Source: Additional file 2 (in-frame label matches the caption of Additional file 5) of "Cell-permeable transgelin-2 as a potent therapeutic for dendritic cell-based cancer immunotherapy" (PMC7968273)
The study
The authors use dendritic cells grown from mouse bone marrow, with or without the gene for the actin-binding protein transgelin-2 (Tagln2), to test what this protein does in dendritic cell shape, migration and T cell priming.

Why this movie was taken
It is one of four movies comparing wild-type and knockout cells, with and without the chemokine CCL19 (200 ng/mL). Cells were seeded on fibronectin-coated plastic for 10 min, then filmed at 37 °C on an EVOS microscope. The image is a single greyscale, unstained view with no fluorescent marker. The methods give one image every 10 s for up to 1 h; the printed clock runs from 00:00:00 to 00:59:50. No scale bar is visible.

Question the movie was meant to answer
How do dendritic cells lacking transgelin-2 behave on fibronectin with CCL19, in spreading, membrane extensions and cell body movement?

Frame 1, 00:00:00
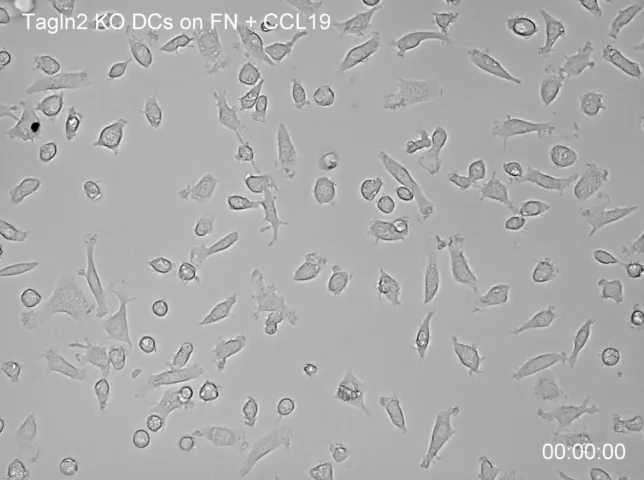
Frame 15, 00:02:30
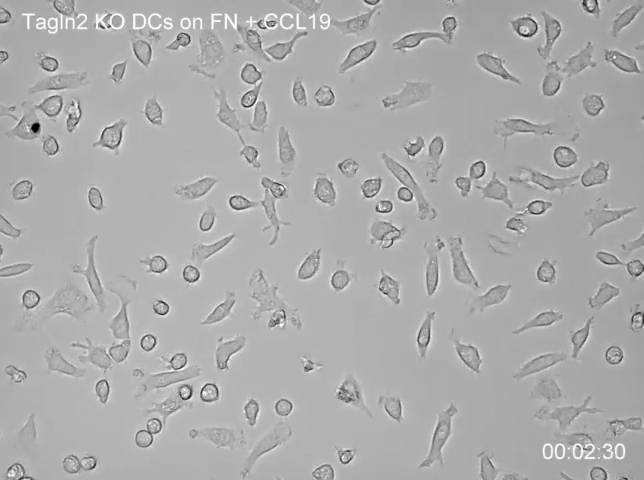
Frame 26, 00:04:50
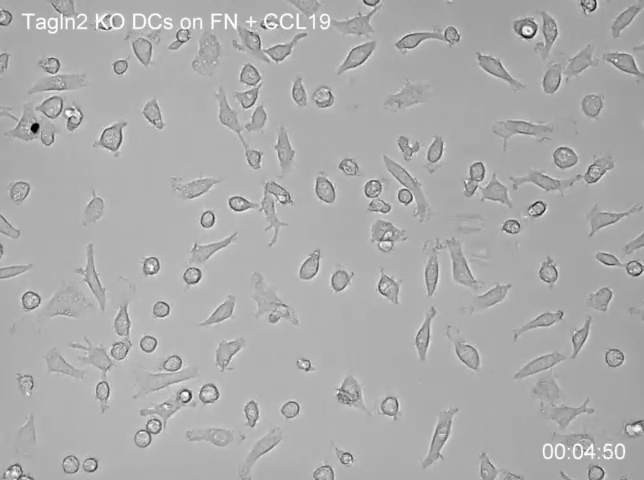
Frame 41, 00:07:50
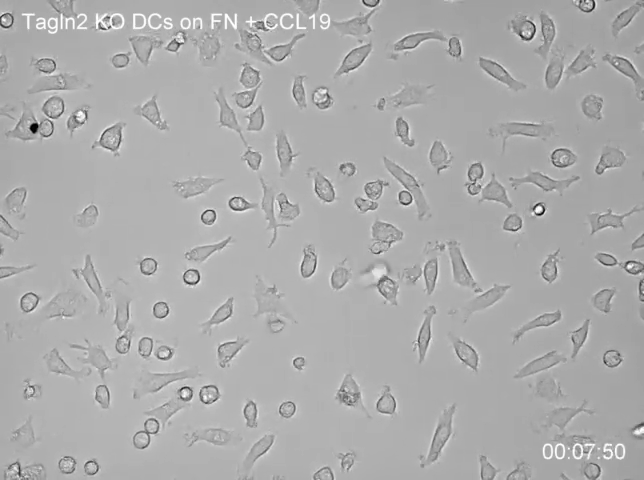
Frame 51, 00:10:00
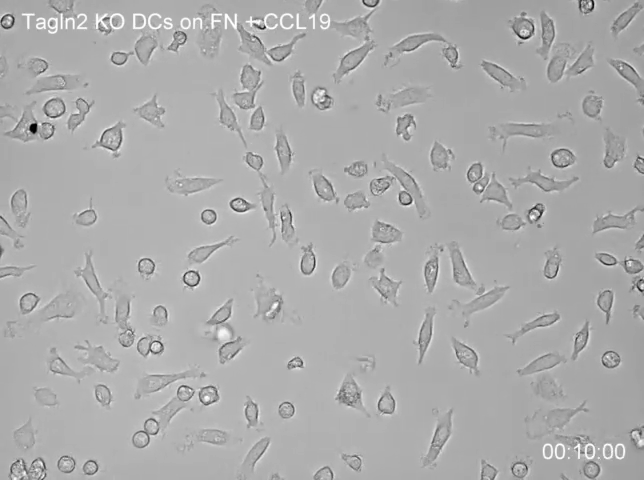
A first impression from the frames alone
One cell seems to migrate persistently for about 37 min, moving from neighbour to neighbour, although the notes split it into several brief movers. In the close-ups, the compact cell over the branched cell at frame 1 can be followed: flat beside that cell (41-42), a spindle (50-51), lobed on the oval cell (58-67), star-shaped (83-94), a block (100-122), bridged to the oval (116-141), free and flat (149-157), long (166), then compact beside another pair (172-205). Net path is roughly four to five cell lengths by eye, mostly one way. The notes describe these segments as separate short crawls, so 'seldom sustained crawling' may be wrong for this cell. Inference: it shows full coupling of protrusion, traction and rear release without transgelin-2, and may use contacts with neighbours as stepping stones.

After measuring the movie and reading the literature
One knockout immune cell really does keep crawling
One dendritic cell labelled as lacking transgelin-2 crawled about five cell diameters mostly one way in 39 minutes and then drew back and left the focal plane; over 10-20 minute stretches a few other cells in this movie and two normal cells travel about as far, and nothing shows that it needs its neighbours as stepping stones.

The first reader suspected that several brief crawls noted in this movie belong to one cell. For this one cell that is right. In close-ups at steps of 1-6 frames the cell lying over the top of the branched cell slides down its right side, fans out, narrows to a spindle, touches the oval cell, spreads into a star, becomes a block, frees itself, elongates to the right and comes up under a pair of cells. At the two places where a swap was feared it is outlined by clear background or keeps its own outline. By hand waypoints it covers 144 px net over 185 px of path in 39 minutes, about five cell diameters, in three fairly straight bouts with a near-stall around frames 91-122.

The end needs correcting. After frame 190 a cell of that pair comes down onto it, it turns tall and bright, moves back 27 px, and between 46:10 and 46:30 leaves the focal plane while its partner remains. By frame 218 net displacement is 117 px and the net-to-path ratio only 0.55. Detachment is inferred.

Is it special? The deciding test, whole-hour tracks of all cells in both genotypes, could not be done: one automatic method failed on this very cell and the other breaks at contacts. In shorter windows it is in the upper tail: its 10-minute median of 42 px compares with 11 px for the typical cell's best. Over about 21 minutes 2/77 tracks here and 2/63 in wild type reach its 68 px. No other cell was shown to match the whole run. The 10-minute counts lean to the knockout, 13/159 against 4/161 above 30 px, p=0.026. That goes against 'nothing unusual', but fragments repeat cells, there is one field each, and flatter wild-type cells segment worse, so I leave it undecided.

The stepping-stone idea is not supported. It is on average no faster in contact, its slowest phase is in contact, and neighbours are no nearer than for random placements or cells at large. Other movers cross open ground. Coupled traction and rear release is an inference from shape.

The paper does not track these cells in the passages I found, but Fig. 3b grades the irregular class, about 31% of knockout cells, as migrating '+++', and Fig. 3a shows reduced, not absent, migration. That figure's knockout cell is visible in this file, which supports the printed label. Persistent and stalled modes in bone-marrow dendritic cells on fibronectin are published. The track is real and corrects 'seldom sustained crawling' for one cell; most likely it is ordinary heterogeneity.

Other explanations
1) Identity swap joining several brief movers: against, continuous close-ups and clear background at the suspect times; 0.04. 
2) Contacts act as stepping stones: not supported. Eye-scored contact covers 61% of frames (for the idea), but mean speed is 4.1 px/min in contact and 5.3 free; the slowest phase (101-137, 2.5 px/min) is in contact and the fastest (38-48, 8.6 px/min) is free or nearly so. One contact phase (49-66, 5.6 px/min) is faster than two free ones (3.8, 4.8), so the trend is not uniform. A neighbour centroid lies within 30 px in 39% of sampled frames, 63% for the path randomly placed and rotated (P(null>=observed)=0.91), 43% for cells at large; centroid distance misses elongated neighbours and the null allows overlap, so this only shows no excess. Movers in open ground exist (#1030, #409; WT #1921). A causal test would need isolated cells. 0.06. 
3) Passive drift, flow or towing: against, adjacent cells stay put and it turns with its own lamella, whereas floating cells cross in one or a few frames; 0.02. 
4) Knockout has more persistent movers: counts above lean this way, p=0.026, but fragments of one cell count more than once (the focal cell itself twice), flatter wild-type cells fragment more, one field each; at 21 min the counts are 2/77 and 2/63. Undecided; 0.08 and compatible with the main reading.

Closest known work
PMC10110959 (opened): 2D tracking of GM-CSF mouse bone-marrow dendritic cells on fibronectin found slow-diffusive, slow-persistent and fast-persistent modes with single cells switching; means 2.58, 2.21 and 6.27 um/min. Same: cell type, fibronectin, persistence mixed with stalls, outlier movers. Differs: not transgelin-2 knockout, gel confinement, sparse seeding to avoid contacts, 24 h. The focal path speed is about 4.8 px/min, about 1.7 um/min if the printed Fig. 3b bar is right (about 0.35 um/px, rough). Left as new: only that one knockout cell shows such a run. PMC7968273 (source, opened): irregular knockout class graded +++ for migration. PMC8060441, PMC10015900, PMC9395945: seen only as search openings, not opened; general context.

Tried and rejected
Label propagation from frame 1 failed its positive control: the focal cell fused with the branched cell, so it was dropped. The linker breaks tracks at contacts; it recovers the focal cell only as fragments (#7, #727), and #7's centroid partly includes the branched cell. Its population figures describe unbroken stretches, not whole-hour persistence, and cannot measure how rare the 39-min run is. Stepping-stone and knockout-excess ideas were tested and not upheld. Tracks that start at the frame edge (#1173, #384) may bias net displacement. A search for crawling along neighbours mostly gave endothelial-crawling papers.

